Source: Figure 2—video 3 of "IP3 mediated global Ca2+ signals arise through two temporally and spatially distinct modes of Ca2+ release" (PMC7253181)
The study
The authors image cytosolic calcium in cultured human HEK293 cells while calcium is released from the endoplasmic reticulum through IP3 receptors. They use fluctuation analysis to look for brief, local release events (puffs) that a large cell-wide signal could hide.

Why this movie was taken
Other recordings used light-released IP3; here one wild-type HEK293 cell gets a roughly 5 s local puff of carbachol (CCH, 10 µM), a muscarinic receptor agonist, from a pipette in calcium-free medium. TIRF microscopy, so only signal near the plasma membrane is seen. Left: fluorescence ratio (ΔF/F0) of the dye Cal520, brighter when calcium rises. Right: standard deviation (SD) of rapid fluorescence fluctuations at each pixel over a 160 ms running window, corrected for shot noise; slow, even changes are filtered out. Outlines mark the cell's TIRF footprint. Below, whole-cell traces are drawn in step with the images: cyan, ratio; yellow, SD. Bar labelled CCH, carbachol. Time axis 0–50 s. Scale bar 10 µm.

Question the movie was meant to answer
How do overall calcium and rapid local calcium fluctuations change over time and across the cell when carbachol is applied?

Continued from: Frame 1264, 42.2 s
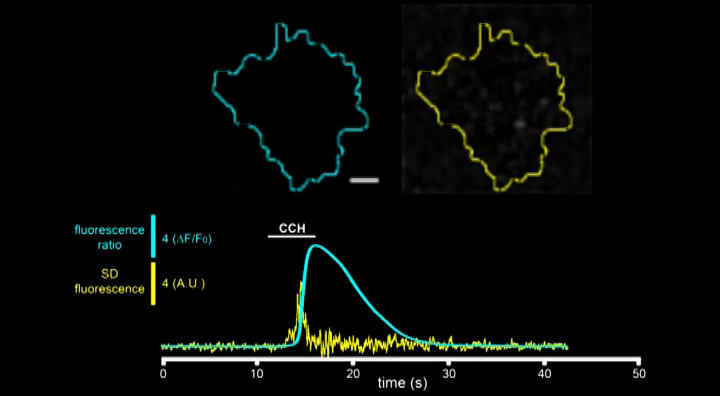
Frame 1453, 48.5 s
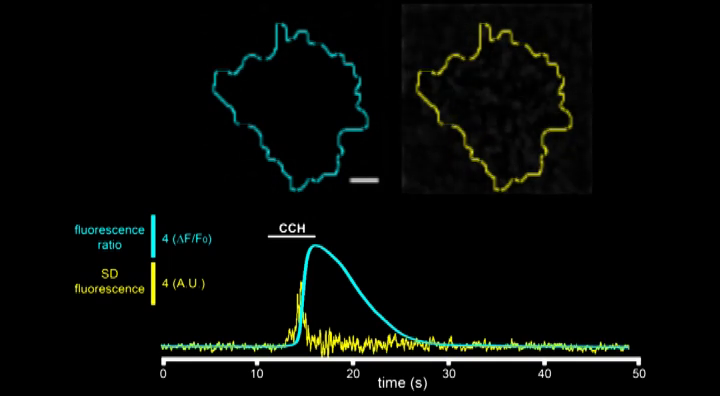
The cell falls quiet, then one site fires again near the end. The Cal520 ratio runs flat on its pre-stimulus baseline. From about 42.4 s the SD map shows nothing above its resting mottling for some 5 s; a weak spot at 45.4 s is no stronger than resting specks. The bout of late puffs has therefore ended, probably because IP3 has fallen too low to excite most clusters.

At 47.7 s a single bright, compact focus flashes in the lower middle for about 0.1 s, at the same site that fired first at 13.1 s and repeatedly since. Its strength matches that first flash, so this cluster and the ER around it can still deliver a full-sized puff. It may run on a trace of IP3 or be spontaneous.

With no second cell-wide rise for over 30 s after the carbachol bar ended, one brief application produced a single global cycle, but two bouts of punctate release: an intense one of about 2 s that collapsed before calcium peaked, and a sparse one as calcium fell and after it reached baseline. Puffs therefore probably help start the rise, while smoother release carries it to its peak. Their return as calcium falls fits recovery from receptor inhibition or refilling of stores, which this movie cannot separate.

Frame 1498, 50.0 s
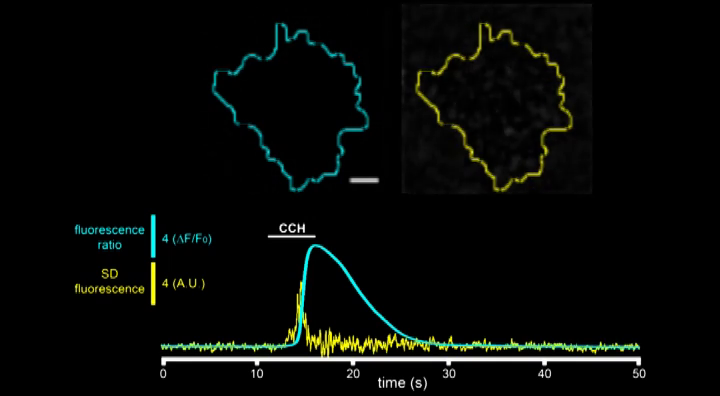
The cell's overall calcium did not change in the last 1.5 s: it ends the recording with the Cal520 ratio flat on its pre-stimulus baseline and whole-cell SD within its resting jitter. A small SD focus does appear in the lower middle at 49.9 s and has almost faded by 50.0 s. It is weaker than the flash at 47.7 s but lies at the same site, so a small release from that cluster is more likely than noise, although it leaves no mark on the whole-cell trace.

About 34 s after the carbachol bar ends, the cell has therefore restored its resting cytosolic calcium without a second global cycle, while at least one cluster remains able to fire. That does not show full recovery: the ER may still be short of calcium lost to the calcium-free medium, and only a second carbachol puff or a direct measure of store calcium could test this.

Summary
Carbachol activates muscarinic receptors, which work through Gq and phospholipase C to make IP3. IP3 opens ER calcium channels, and released calcium can recruit neighbouring channels; SERCA and plasma-membrane pumps then clear it. These steps are known from other work; the movie shows only calcium near the membrane.

The HEK293 cell rested until carbachol was applied at about 11 s. After roughly 2 s, SD rose at discrete sites while the Cal520 ratio was almost flat. SD peaked near 14.6 s, with compact foci in the lower middle, then fell to near rest between 15.2 and 15.5 s. The ratio kept climbing, from a central glow out to the lobes, and peaked at about 9.4 ΔF/F0 near 16.1 s, as carbachol ended. Calcium then declined, first in the centre and 1-2 s later in the lower lobe, and was close to baseline by about 30 s. From about 24 s brief SD foci returned at the lower-middle sites and recurred until about 42 s, with another at 47.7 s. A neighbouring cell rose later, from about 18.2 s. No second global cycle followed by 50 s.

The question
Rapid fluctuations were local and came in two bouts: an intense one from about 13 to 15 s, strongest in the lower middle, and a sparse one as calcium fell and after it reached baseline. Overall calcium rose later than the first bout, spread through the footprint and lasted over 10 s more. The frames at 14.4–14.8 s show the flicker and its mismatch with the central glow: regions rising equally fast elsewhere showed only about a fifth of the SD. Those at 15.2–15.7 s show SD falling to rest while the ratio still climbs; 28.2, 30.4, 31.2 and 47.7 s show late flashes with little or no ratio signal.

The movie answers the descriptive question clearly for this cell. It answers only partly how release works: low SD near the peak cannot distinguish closed receptors from smooth release, deeper release or dye saturation, and one cell cannot show generality. In another recording of the study, a cell with partly emptied ER gave a global rise with almost no SD increase, so a global rise need not raise SD, and store depletion is a plausible way for puffs to stop.

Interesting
1. The strongest flicker lay about 10 µm from the centre of the early glow, a region that later became the dimmest part of the cell. Puff-generating clusters near the membrane may be separate from deeper ER that supplies much of the calcium. The mismatch is clear; the explanation is a guess. Fast volumetric imaging with labelled IP3 receptors and ER could test it.

2. Puffs vanished near the calcium peak and came back at the same places: the site that fired first, at 13.1 s, flashed again at 28.2, 30.4, 31.2, 32.9 and 47.7 s. The recurrence is clear. It suggests that IP3 outlasted the calcium signal and that calcium inhibition or store depletion had silenced the clusters. An IP3 sensor and an ER calcium sensor, imaged with the puffs, could separate these.

3. The neighbouring cell responded about 4–5 s later. Later agonist arrival, slower IP3 build-up or gap-junction transfer could explain this. The delay is clear, its cause unknown. Uniform carbachol, a gap-junction blocker and an IP3 sensor would help separate these.

